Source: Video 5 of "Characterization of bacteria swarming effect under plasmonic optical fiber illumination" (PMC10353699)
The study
The authors coat microstructured optical fibre tips with gold so that laser light heats them locally (plasmonic heating), and test how suspended bacteria and polystyrene beads behave nearby.

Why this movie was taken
It compares six suspensions at the tip of the plasmonic fibre, named by on-screen labels: KP (Klebsiella pneumoniae), EC (Escherichia coli), SAg (Streptococcus agalactiae), SAu (Staphylococcus aureus), SEp (Staphylococcus epidermidis) and PS_1.1 (1.1 µm polystyrene beads). The clips seem to run one after another, starting with KP and ending with PS_1.1. The fibre (220 µm diameter) lies horizontally in a 10 µL drop in a 360 µm thick spacer; bacteria are in PBS, at roughly 10^7 cells/mL. Transmitted-light microscopy, 10x lens, no fluorescence: particles block or scatter light, so more particles make an area darker. Labels show laser ON (785 nm, 75 mA diode current) or OFF. Recorded at 30 frames per second, shown at x16 speed; no clock or scale bar in the frames seen.

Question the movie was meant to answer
Does the distribution of particles near the fibre tip change with the laser on or off, and does it differ between samples?

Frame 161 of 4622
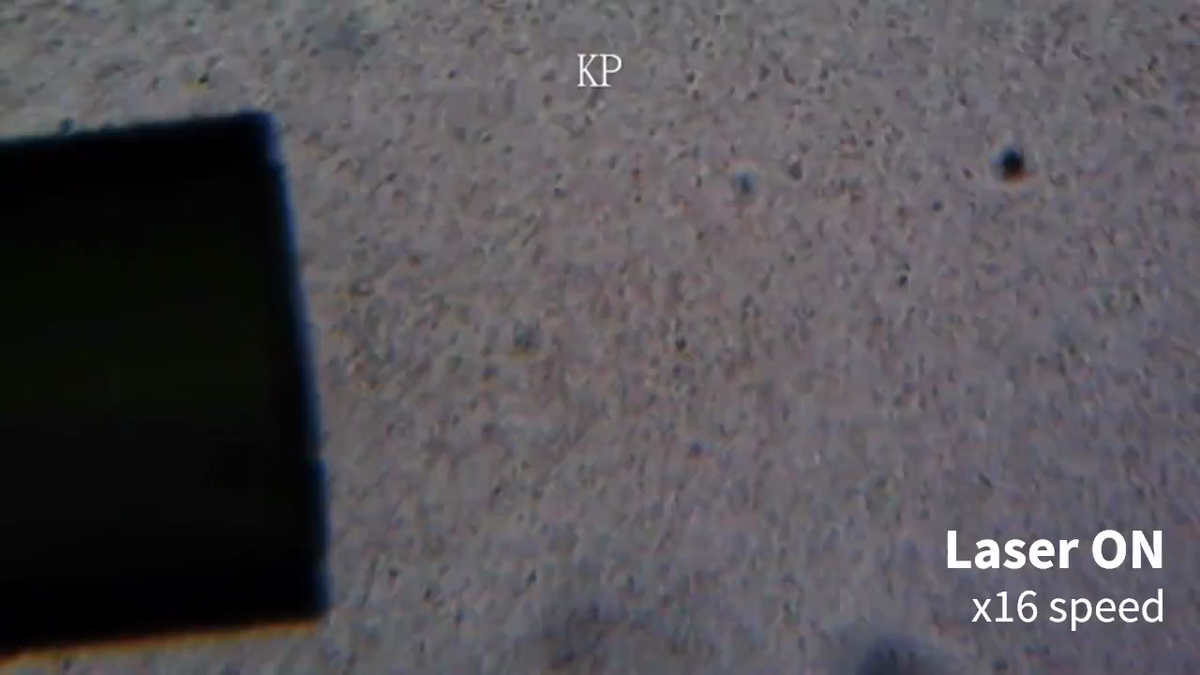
The suspension holds *Klebsiella pneumoniae*, a capsulated, rod-shaped bacterium roughly 1-2 µm long that has no flagella and does not swim (nonmotile and capsule-forming, PMC4786646). In PBS the cells lack nutrients and should barely grow, so Brownian motion, settling and fluid flow would normally move them. Diffusion alone carries such a cell only micrometres in a minute, little against the 220 µm fibre beside it. Any fast, large-scale redistribution would therefore point to transport by the heated liquid. The gold on the fibre tip absorbs the laser light and warms the adjacent water, which could drive convection or push cells along the temperature gradient (thermophoresis).

This is probably the unheated baseline: the label reads ON, but no laser light shows at the gold face. The *Klebsiella* population is fairly evenly dispersed, and its fine dark grain reaches the tip face with no clear depleted zone or dense cloud, and no vapour bubble is visible. The few larger dark bodies are probably aggregates or debris. One frame cannot reveal flow, nor whether the cells are alive.

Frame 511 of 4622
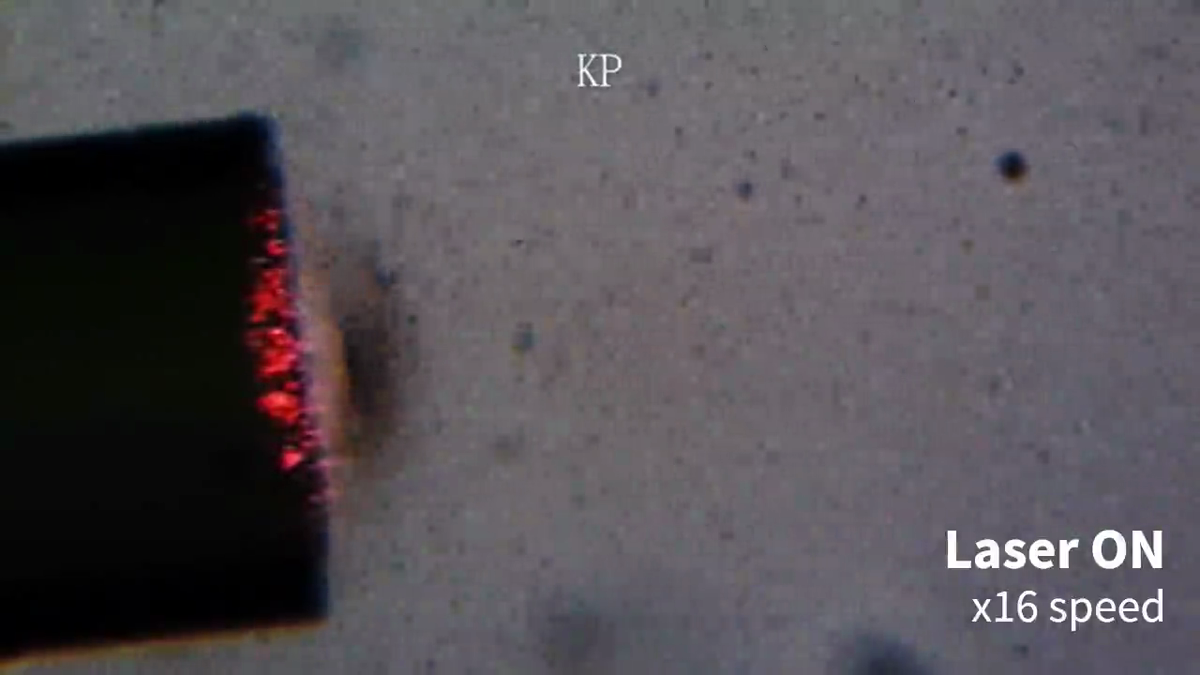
The heated tip is now gathering *Klebsiella* from the surrounding liquid, and very quickly: a dark cloud stands in front of the gold face within about 8 s of real time after laser light appears there. It then keeps gaining for the rest of the 3 min of heating, broadening along the face and ending roughly 70% stronger than it was after 20-30 s. Arrival therefore still outpaces loss. The fine grain of dispersed cells thins across the field, and its pattern is largely replaced every 4 s, so the suspension is moving.

In 8 s, diffusion would carry these non-swimming cells only 2-3 µm, so flow must deliver them: probably warm water rises at the tip and cooler suspension is drawn in. Earlier work with a gold-tipped plasmonic fibre described such a ring-shaped circulation (PMC8367256).

The cloud sits off the face, behind a paler layer roughly 10-15 µm thick. Cells may be held where inflow turns away from the tip, or where it balances thermophoresis out of the hottest water; that earlier work inferred thermophoresis toward the tip, so its direction is open here. Refraction by heated water or a small bubble could also make the pale layer, and nothing shows whether the cells survive.

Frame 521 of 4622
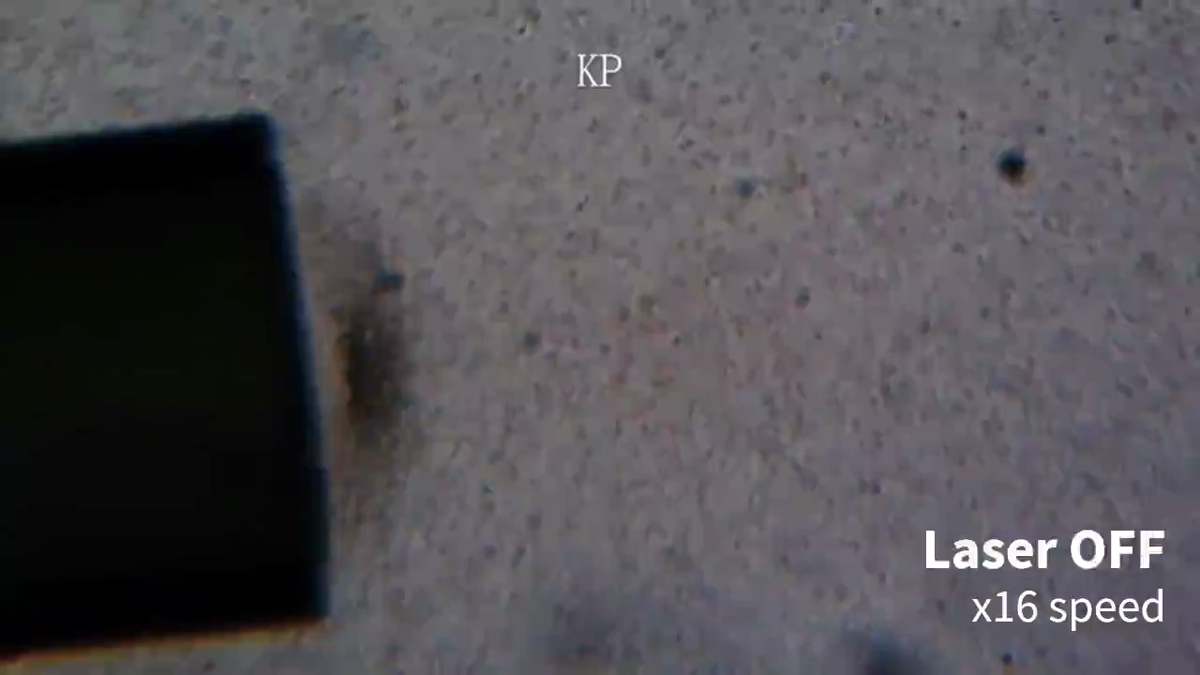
With heating stopped, the *Klebsiella* stay gathered at the tip: the laser glow disappears, but the dense cloud keeps nearly the same place and extent over about 5 s of real time. Heat should spread out of so small a volume of water within roughly a second, so convection probably dies almost at once. The cells then have only diffusion, about 2 µm in this time, and slow settling to disperse them. The cloud could also be partly clumped, which this short interval cannot test.

The pale layer by the face also persists, making refraction by hot water less likely and a real cell-poor gap more likely, though a bubble is not excluded.

Across the field, the grain of dispersed cells sharpens abruptly, too fast for cells to diffuse back or multiply. They were probably blurred by flow and video compression, so the earlier thinning was at least partly apparent rather than true depletion.

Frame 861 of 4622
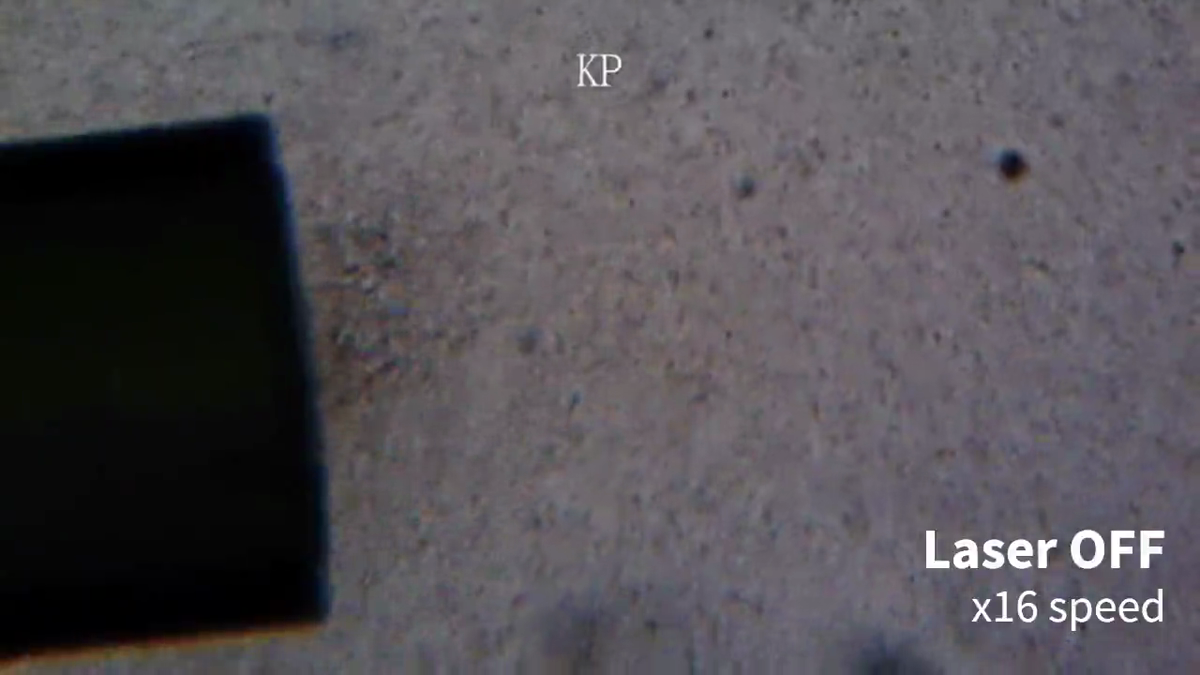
Without heating, the *Klebsiella* cloud comes apart over about 3 min of real time, so the laser was needed to hold it together. The compact mass first widens and pales over about a minute, then resolves into distinct grains that spread and thin. Its outer edge advances roughly 30 µm, and cells enter the pale layer by the face. That supports a cell-poor gap, though a shrinking bubble could look similar.

The liquid has not come fully to rest. Dispersed cells all across the field drift together along the direction of the face at about 0.15-0.2 µm/s, some 30 µm in this time, and the cloud shifts the same way, while the fibre and the large dark body stay put. Diffusion should carry the cells only about 10-15 µm, so my earlier view that diffusion and slow settling alone would disperse them looks incomplete. Drift explains movement along the face; spreading away from it may need collective sinking of the concentrated suspension, which could also bring grains into focus. The mass was not fused into one aggregate, but some grains may be small clumps. Dispersal says nothing about viability.

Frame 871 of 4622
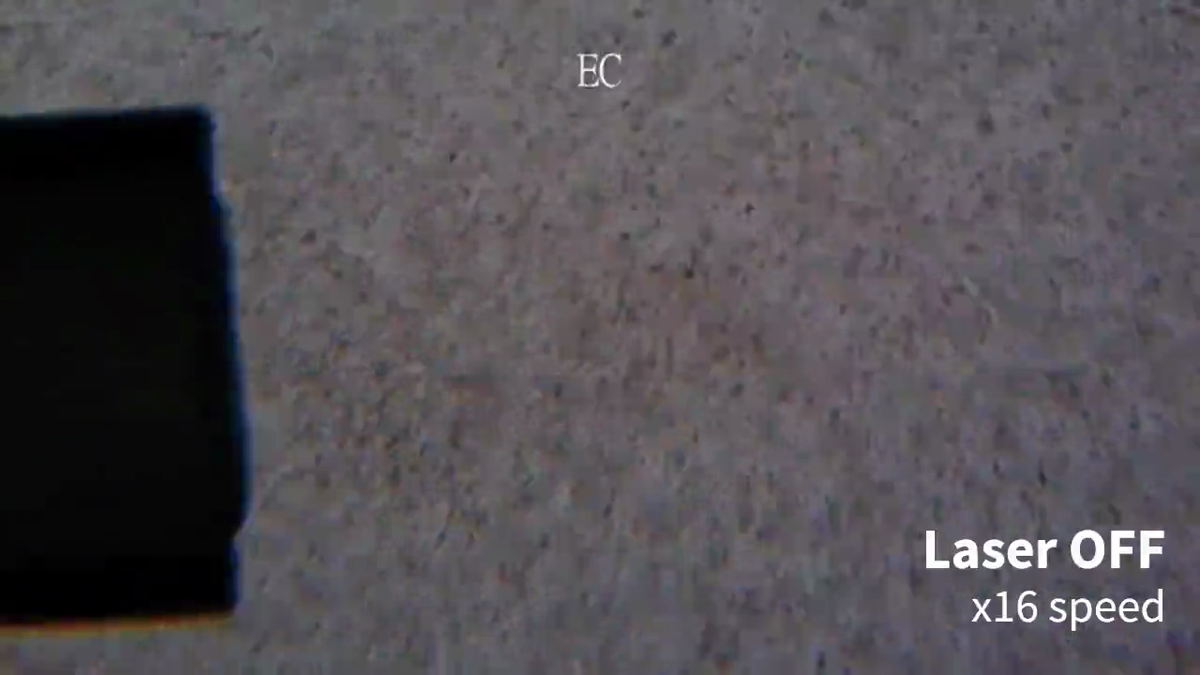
The movie has cut to a new drop, so the loss of the *Klebsiella* cloud here is a change of sample, not further dispersal. The unheated *E. coli* are spread through the liquid as fine grain reaching the tip face, with no compact cloud and no broad cell-poor layer. No laser glow shows, in keeping with the OFF label. A slightly denser patch of grain lies in front of part of the face, perhaps chance unevenness or left over from handling or earlier heating. It is too faint to call accumulation.

Many *E. coli* strains have flagella and swim at about 20-30 µm/s, and in other work they stay motile for a time in buffer without nutrients. Motile cells could mix across 100 µm or more within a few minutes, much faster than non-swimming *Klebsiella*, and might resist or escape a heat-driven cloud. One frame of this sample cannot show whether these cells swim.

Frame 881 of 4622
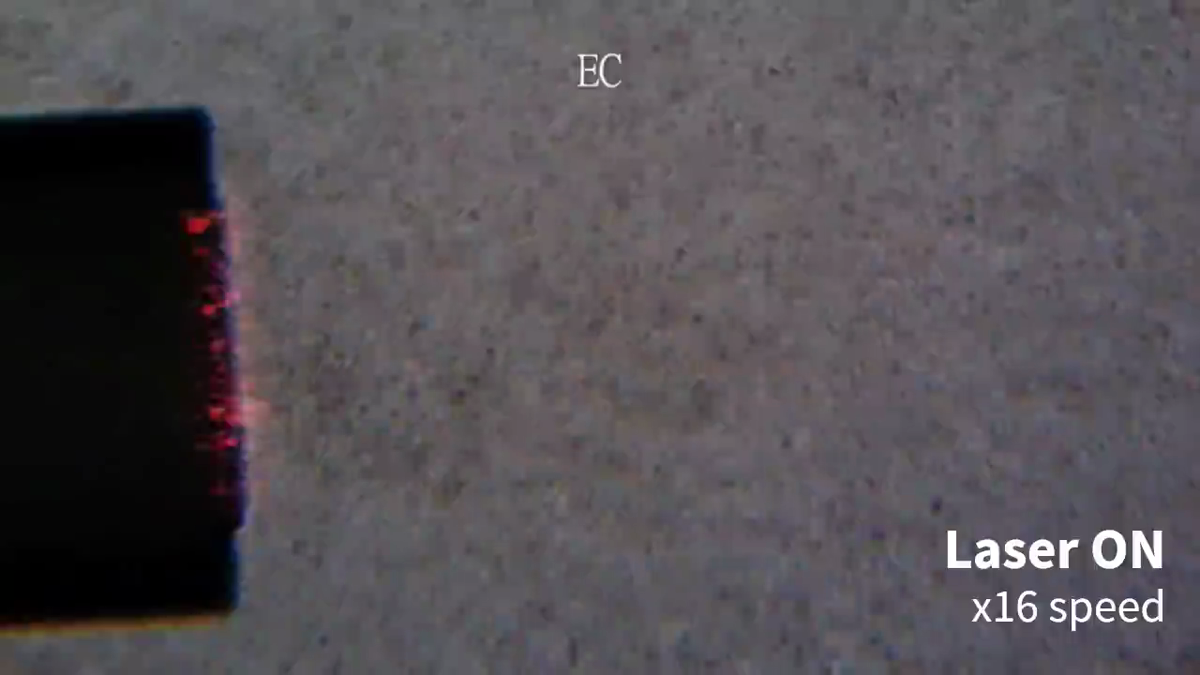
The laser has begun heating the tip, and the *E. coli* suspension is probably starting to move, though no distinct cloud has formed in the 4 s or so of real time since the light came on. Laser light now shows along the gold face, and the grain of dispersed cells softens almost everywhere at once. This is the reverse of the sharpening seen when the *Klebsiella* heating stopped, so it more likely reflects cells carried by flow and smeared by video compression than real loss of bacteria. Swimming could blur them too, but would not by itself explain why this coincides with the laser.

The faint patch of denser grain in front of the lower face remains, perhaps slightly darker, but it was there before heating, so it is not yet evidence of gathering. Heat should already have spread through this small region. *Klebsiella* took up to about 8 s to form a visible cloud, so it is too early to say whether *E. coli* resist collection.

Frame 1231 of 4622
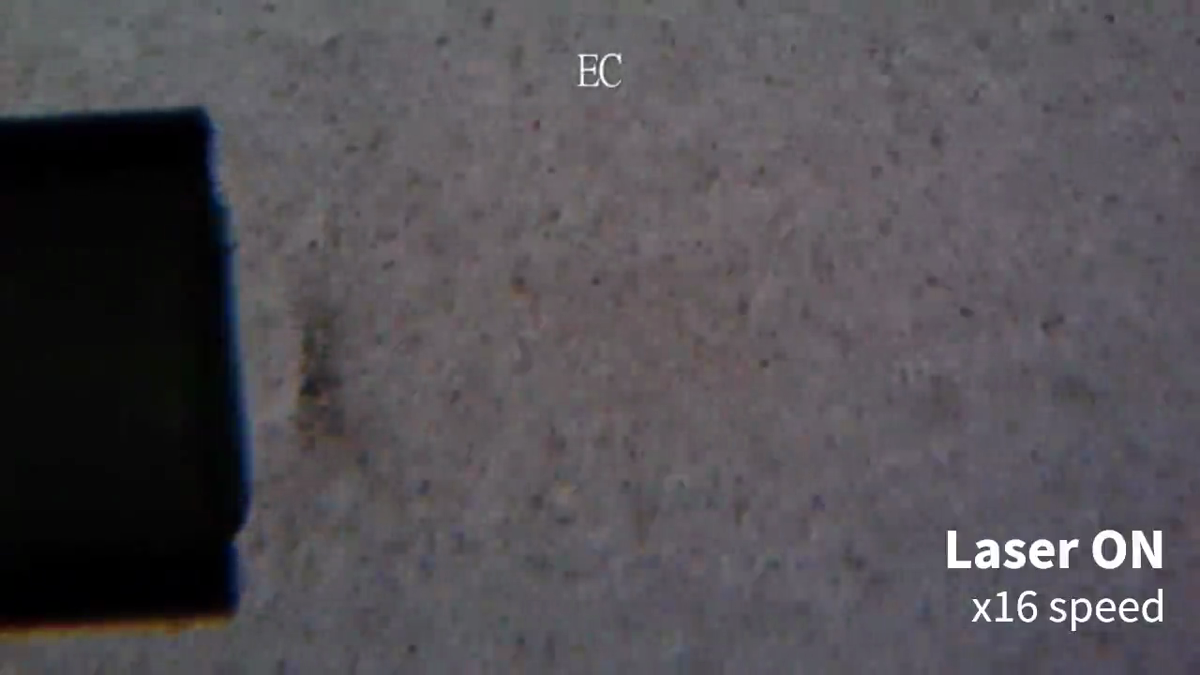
Heating collects *E. coli* as well: a dark patch is discernible 8-12 s of real time after the light came on, and by about 20-25 s it is a compact band, roughly 65-75 µm long and set off from the gold face by a pale gap of about 25 µm. Collection nearly as fast in non-swimming *Klebsiella* points to shared heat-driven transport, so motility, if these cells have it, did not prevent capture.

Unlike the *Klebsiella* cloud, which kept growing, this band is strongest about 35-40 s after heating began and then loses roughly a quarter of its darkening before settling to a steady level for the last 2 min. Loss first exceeds arrival, then balances it, with cells carried away in the circulating water or swimming out; a lower cell density or weaker heating could also keep it small. The band's edge is sharper toward the fibre. Outward thermophoresis against the inflow, flow turning away from the tip, or a bubble could each keep that gap clear.

The laser glow has now gone despite the ON label, and the grain is sharper, so flow has probably just stopped. Band and gap remain, as *Klebsiella*'s did at first.

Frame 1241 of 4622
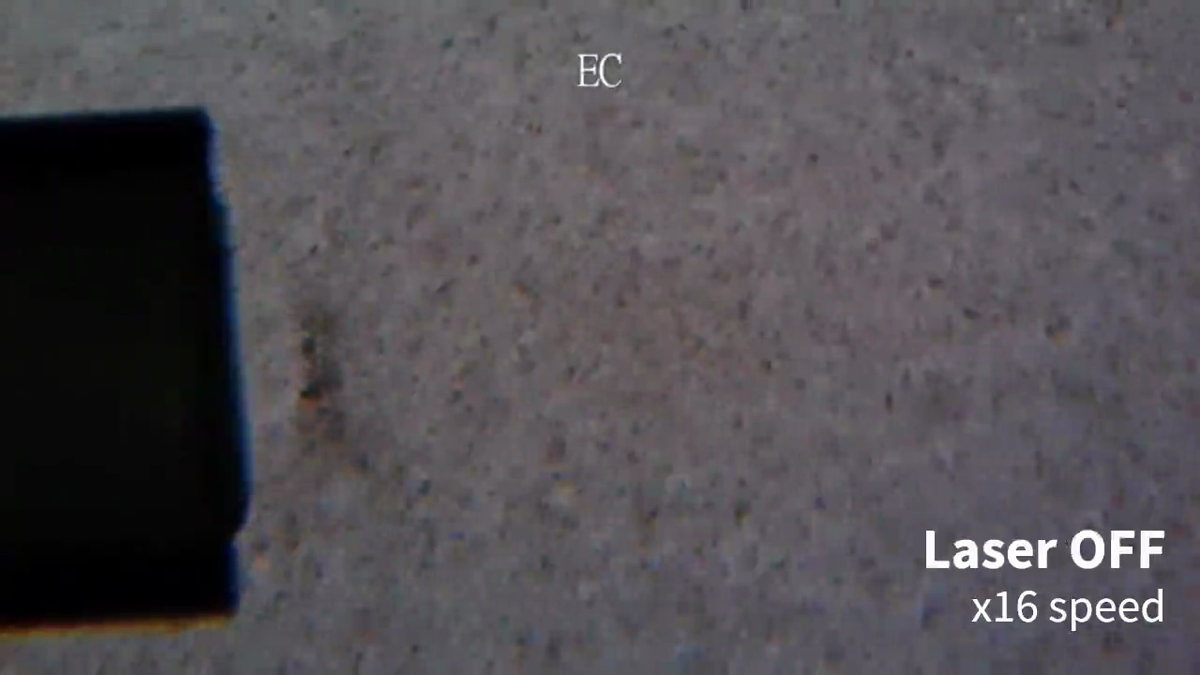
With heating off, the *E. coli* band holds its place in front of the gold face for about 5 s of real time. It looks slightly more broken up, with a faint tail trailing from its lower end, but it has not dispersed. The grain of dispersed cells sharpens further across the field, as it did for *Klebsiella*, consistent with flow dying away.

This persistence says something about motility. At typical speeds, even with frequent turns, swimming *E. coli* should spread tens of micrometres in 5 s, enough to blur a band only about 20 µm wide and fill the pale gap beside it. Most collected cells are therefore probably not swimming freely: the strain may be non-motile, the cells may have lost motility in preparation or through heating, or they may be clumped. That weakens my earlier suggestion that cells swimming out kept the band small. The frames cannot separate these options or show whether the cells are alive.

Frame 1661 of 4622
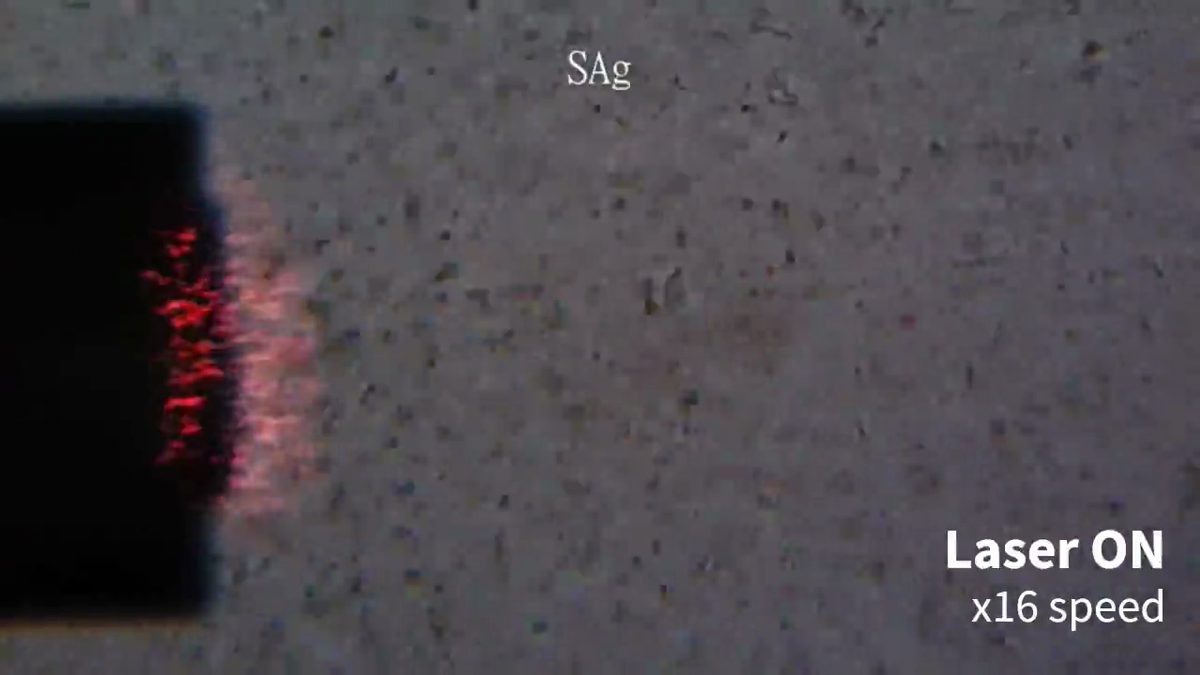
Without heating, the *E. coli* band loosens over about 3 min of real time, so the cells had not fused into one mass. It breaks into grains and fades into a wider, fainter patch, whose centre moves about 8 µm away from the face and a similar distance toward the band's lower end. A remnant still lingers, which supports my view that most of these cells were not swimming freely. The dispersed cells drift only about 5 µm along the face in this time, far less than *Klebsiella* did, so diffusion and perhaps collective sinking probably did most of the spreading.

The next drop holds *Streptococcus agalactiae*, non-motile cocci that typically form pairs and chains. Its coarser, sparser grains probably include such chains or small clumps, and they are spread evenly up to the tip before light appears. Laser light then reaches the tip while the label still reads OFF, so heating began before the label changed. About 35 s later no compact cloud is evident, at most slightly more grain beyond the glow, whereas both rods had gathered visibly within about 12 s. Particle number may differ, and the glow covers the zone where *E. coli* gathered and could hide a thin band.

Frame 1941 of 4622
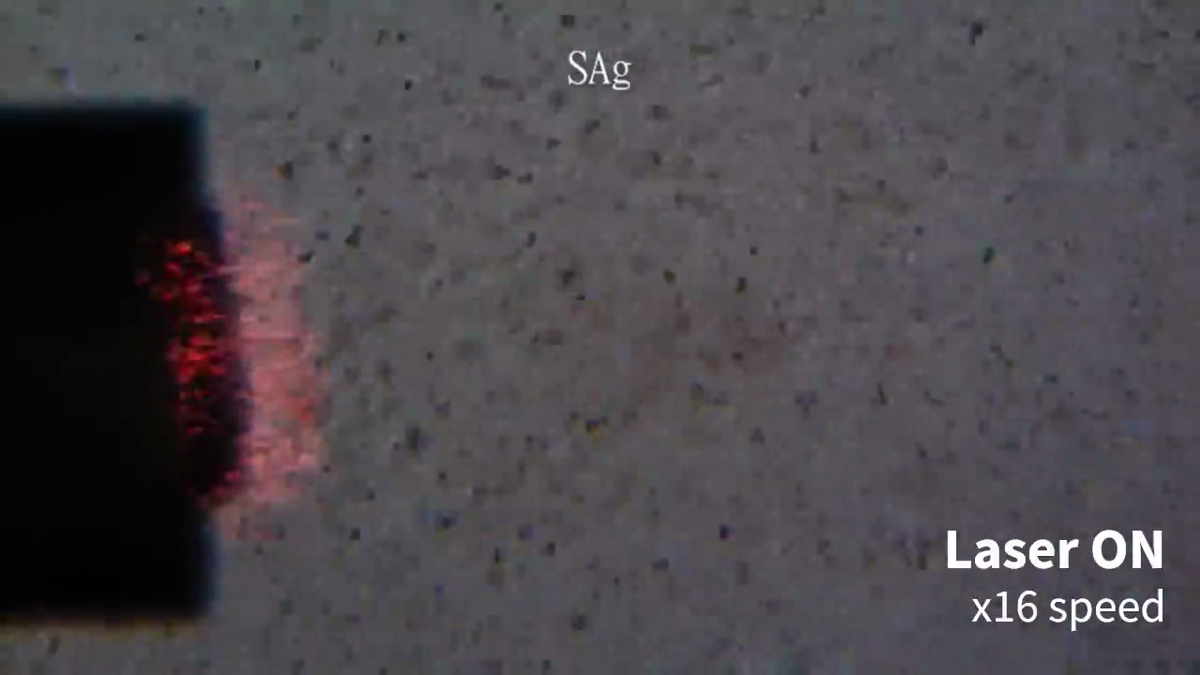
Heating has still not gathered *S. agalactiae* into a visible cloud after about 2.5 min more of real time, whereas both rods formed one within about 8-12 s. Dispersed grains continue to reach the outer border of the laser glow without forming a lasting dense front. A cloud as broad as that of *Klebsiella* would probably project beyond the glow, but a thin *E. coli*-like band could still be mostly hidden.

The suspension is certainly moving: the pattern of grains is almost wholly replaced every 4 s, at least as completely as in the two rods under heating. Diffusion and settling are too slow for that, so heat-driven circulation probably carries these cocci past the tip. Absence of flow therefore does not explain the missing cloud. Grains stay fairly distinct even so, probably because chains and clumps are larger and darker than single rods. Weaker heating of the water next to the gold, fewer separate particles, or a different response of chains to flow and temperature gradient could each limit retention.

